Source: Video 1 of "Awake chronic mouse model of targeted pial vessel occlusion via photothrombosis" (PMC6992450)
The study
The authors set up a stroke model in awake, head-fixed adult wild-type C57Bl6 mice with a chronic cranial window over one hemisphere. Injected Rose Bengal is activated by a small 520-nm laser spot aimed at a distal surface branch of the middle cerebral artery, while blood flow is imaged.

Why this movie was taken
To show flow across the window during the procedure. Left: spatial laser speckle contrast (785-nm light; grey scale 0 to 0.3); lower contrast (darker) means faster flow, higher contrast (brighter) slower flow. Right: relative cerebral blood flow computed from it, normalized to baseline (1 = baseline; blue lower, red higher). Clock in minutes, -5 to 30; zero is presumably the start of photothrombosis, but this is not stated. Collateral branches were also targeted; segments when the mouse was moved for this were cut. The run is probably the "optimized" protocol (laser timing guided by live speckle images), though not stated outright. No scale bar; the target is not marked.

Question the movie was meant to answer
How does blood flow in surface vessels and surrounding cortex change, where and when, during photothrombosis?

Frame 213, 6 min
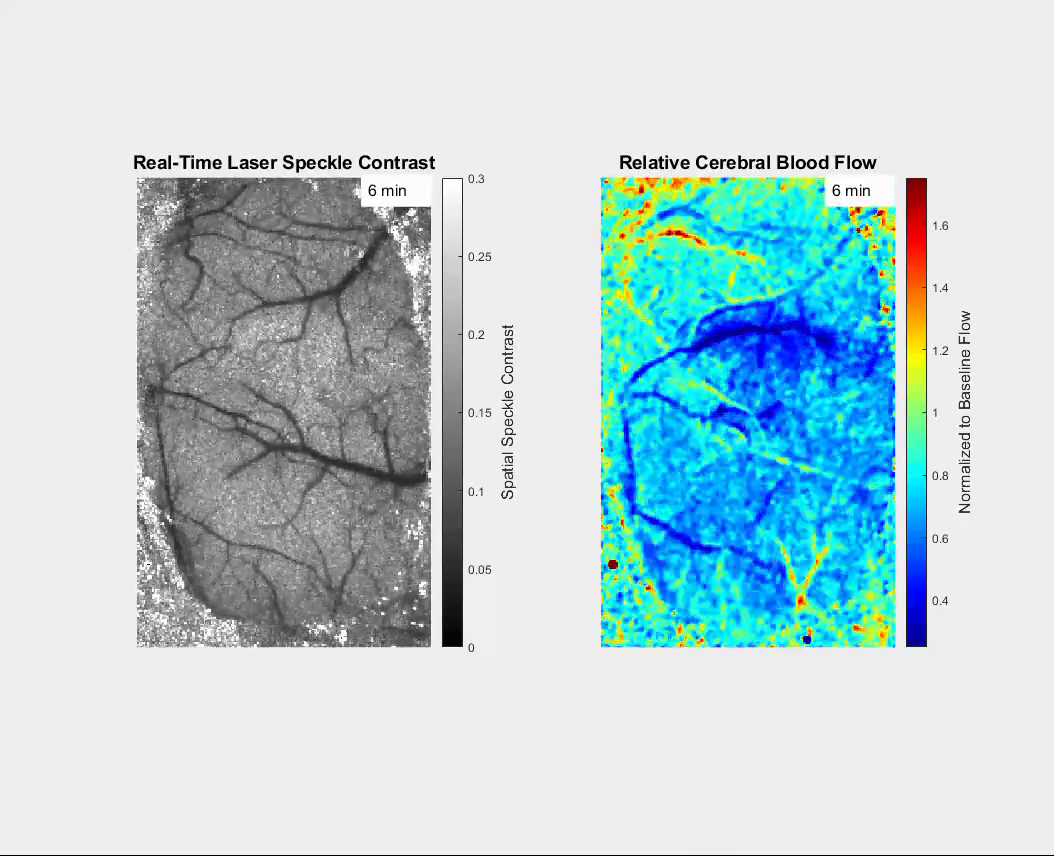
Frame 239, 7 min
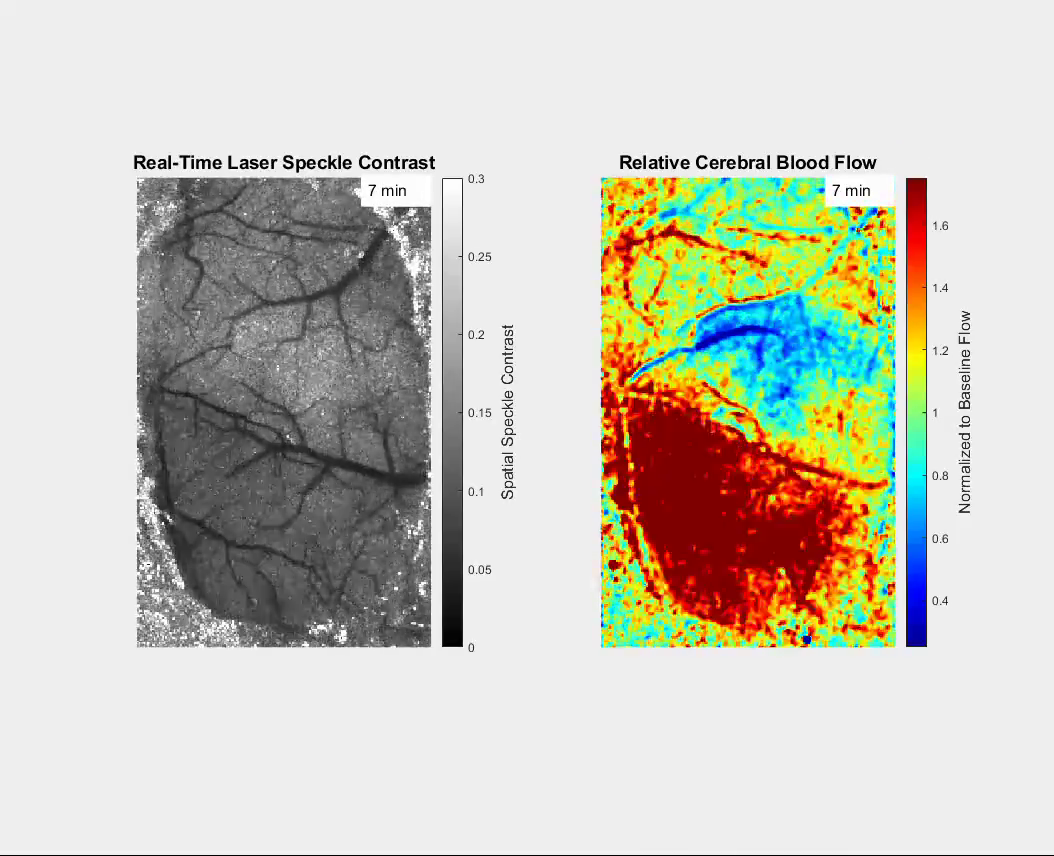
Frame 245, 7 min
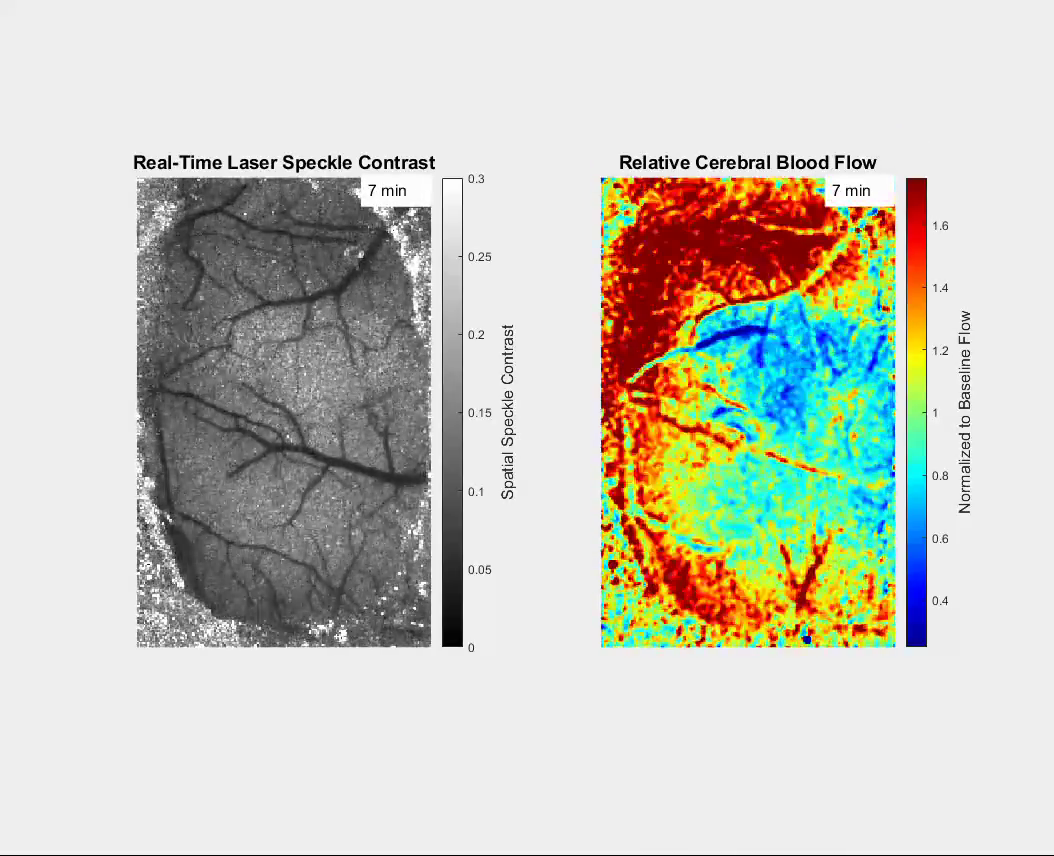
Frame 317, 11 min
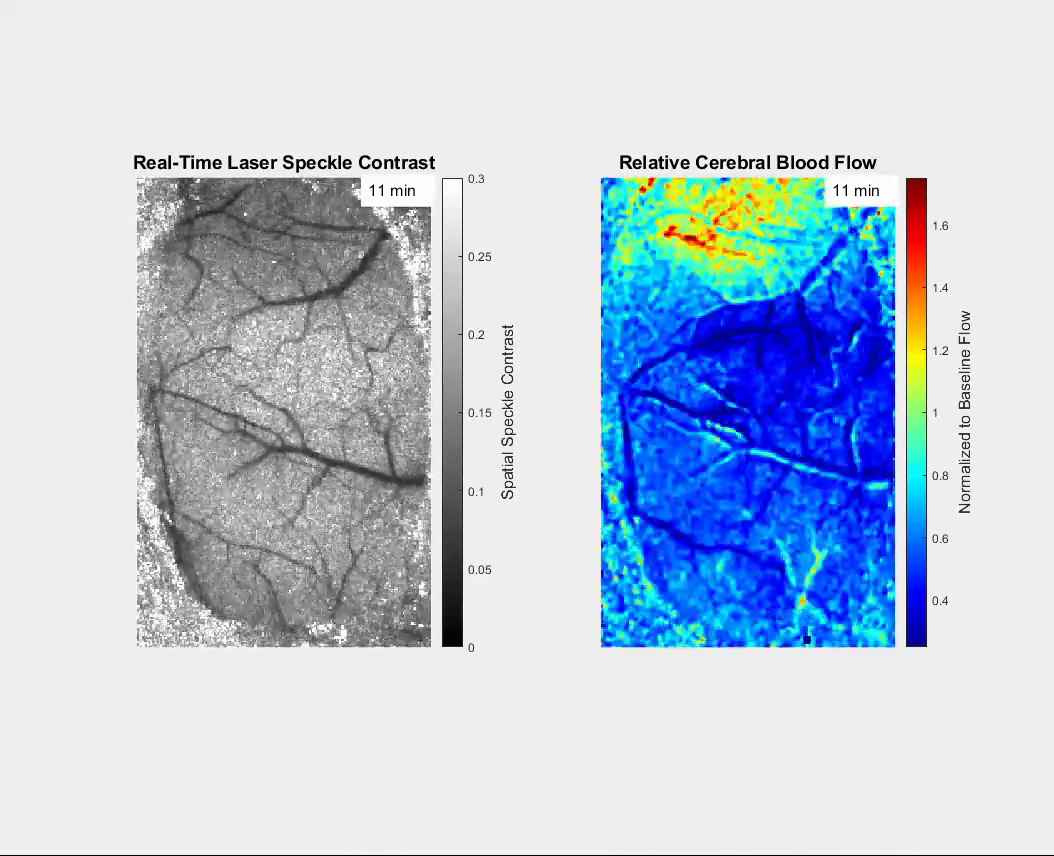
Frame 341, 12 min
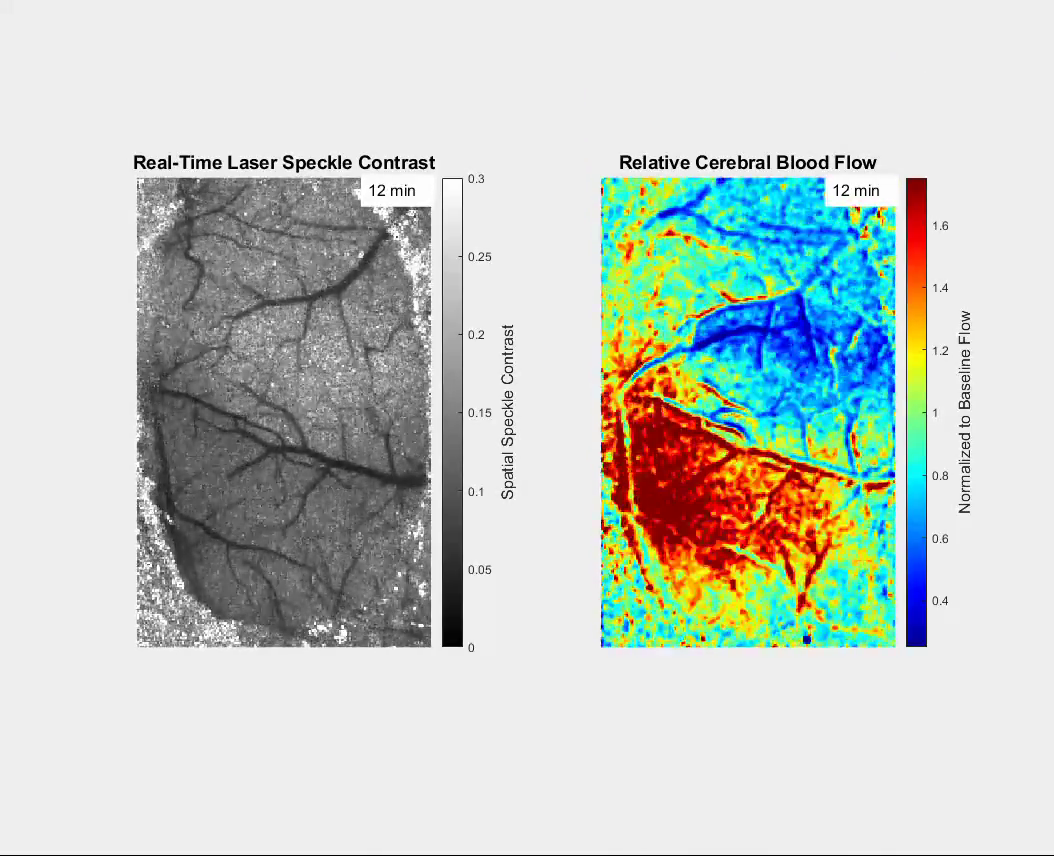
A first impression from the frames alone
A local flow dip at the same core border precedes hyperemic waves in the adjoining flank. Seen: at least three times, low flow deepens or spreads on the second-trunk-facing side of the core shortly before the flank beyond that trunk brightens. This occurs near 6-6.5 min (frame 221), near 19 min (frames 471-481, about 0.5-0.6 or lower, before the wave from 19.3 min) and near 29 min (frame 681, core about 0.4, before the rise at 29.3 min). The notes describe these separately. Known: in poorly perfused cortex, depolarization can constrict vessels (inverse coupling). Inference: this border may be a repeated initiation zone where low supply meets surviving excitable tissue, and the dip could predict the next wave.

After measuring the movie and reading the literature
Small flow dip precedes some stroke blood-flow waves
In one awake mouse having a small stroke, a small patch at the stroke edge loses flow for 20-40 seconds before 2 (perhaps 3) of 11 waves of extra flow in the neighbouring cortex, but two of the three examples first reported begin at cuts in the film where a bypass vessel goes dark.

No electrical, calcium or potassium signal was recorded, so the cause of what follows is untested; and the one statistical test over all waves was weak (p = 0.12 at the named border).

The movie follows cortical flow while a branch of the middle cerebral artery is closed. A poorly perfused core forms between two trunks and broad waves of raised flow cross the cortex around it. The first reader proposed that flow dips at the core's lower border before such waves.

I rebuilt flow from the speckle panel, registered it, and looked for film cuts by loss of fine speckle in static bone. A compact dip leads 2 of 11 waves with no cut between, and a third with a cut between. Only 1 of the reader's 3 examples is among them.

That one is genuine. Between frames 217 and 227 a patch darkens to about 0.5 while the flank stays near 0.75, grows and shifts right; brightening starts beside it at 229 and fills the flank by 235. The same area dims before the next wave (255-259), though there it joins a deeper core and a dark branch, and again at 297-301. A flank control box stays flat then, and the border is silent in three wave-free stretches. But 10 of 26 border detections lie away from these waves, mostly after others.

The other two examples do not carry the claim. At 19 min a cut separates 469 and 471, a wave is already passing and the dip follows it; the next wave enters from the far left. At 29 min the dip begins at the cut 679/681. In both, a feeder of the second trunk darkens in one step. The paper says re-opened collaterals were re-occluded with the mouse moved and those segments removed, and marks a collateral target nearby, although Fig. 3b draws no gap there.

Waves at 3, 14 and 23 min lack a compact leading patch; the 12-min patch accompanies its wave.

The likeliest reading of the 2-3 early events is a peri-infarct depolarization lowering flow where supply is marginal and raising it beyond. A primary local loss of supply remains a real rival.

Fig. 3b plots the flank surges; the passages read do not discuss them. Inverse flow responses and supply-demand triggering are known (nearest opened paper; also 29, 37, 38). The key papers on origin sites could not be opened. What may be new is the repeated site in one awake mouse, and no more.

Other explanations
1. Primary flow loss (thrombus or failing collateral) at the patch triggers the wave by supply-demand mismatch. For: feeder loss before waves at 19 and 29 min; dark branch beside the patch at f255-257. Against for early events: patch recovers by f261-263 and moves at f217-225. 0.3 for early events; likely contributory for the late ones.
2. Registration, scaling or whole-field artefact. For: whole-field dimming at f213, 231, 477, 675, 697; double-edged vessels. Against: patches survive registration and same-frame flank normalisation; control box flat then. 0.05 for early patches; it inflates the dip quoted at 19 min.
3. After-wave undershoot. For: border dips follow waves at f175, 397-399, 501-503, 575-577; f477 follows a wave. Against for early events: patch starts after flow recovered and deepens. 0.1 for early events; large part of the 19-min one.
4. Chance, given a wave about every 2 min early on. For: shuffle p 0.12. Against: same area, growth, contiguity with hyperemia. 0.1.
(Rivals are not all mutually exclusive.)

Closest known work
Nearest opened: PMC9259535, rat incomplete global ischemia with LASCA. Same: poorly perfused cortex answers an ischemic depolarization with a flow drop (18 s after onset), and SDs are said to be triggered by supply-demand transients at the penumbra. Differs: anesthetized, electrically verified, no map of a focal origin. Left as new: only the repeated siting of a leading flow dip at one core border in an awake single-branch stroke (2-3 waves, one mouse).
PMC6062776 (opened): targeted photothrombosis in mouse with LSCI; one depolarization event with flow and pO2 fall; no recurrent origin.
PMC11068759 (opened): mouse dMCAO, ECoG plus speckle at 24 h; biphasic, hypoemic and hyperemic responses.
PMC8504421 (opened): endothelin-1 rat; SDs from around the lesion; cites supply-demand triggering.
PMC9012276 (opened): dMCAO speckle and PID recordings; no origin map.
Tried, not in the open collection: PMC4351476 (von Bornstadt 2015, hot zones) and PMC2892938 (Nakamura 2010, cycling SDs). Seen only as references: Shin 2006, Bere 2014. By title these may already cover what is left as new.

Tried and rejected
Fixed border box over all 11 onsets with shuffled times: weak (p 0.12 at the named border). 19-min dip as precursor: rejected, cut at 469/471 and a wave already present. 29-min dip as clean precursor: rejected, feeder changes at the cut 679/681. First patch detector, normalised to the whole window: gave large blobs in both core and control areas whenever a wave was elsewhere, so replaced by same-frame flank normalisation; the replacement was chosen after seeing the patches and is not an independent test. Exact alignment of the movie clock with Fig. 3b: most surge intervals match, the 18.5-min surge has no clear counterpart, so no exact map is claimed.

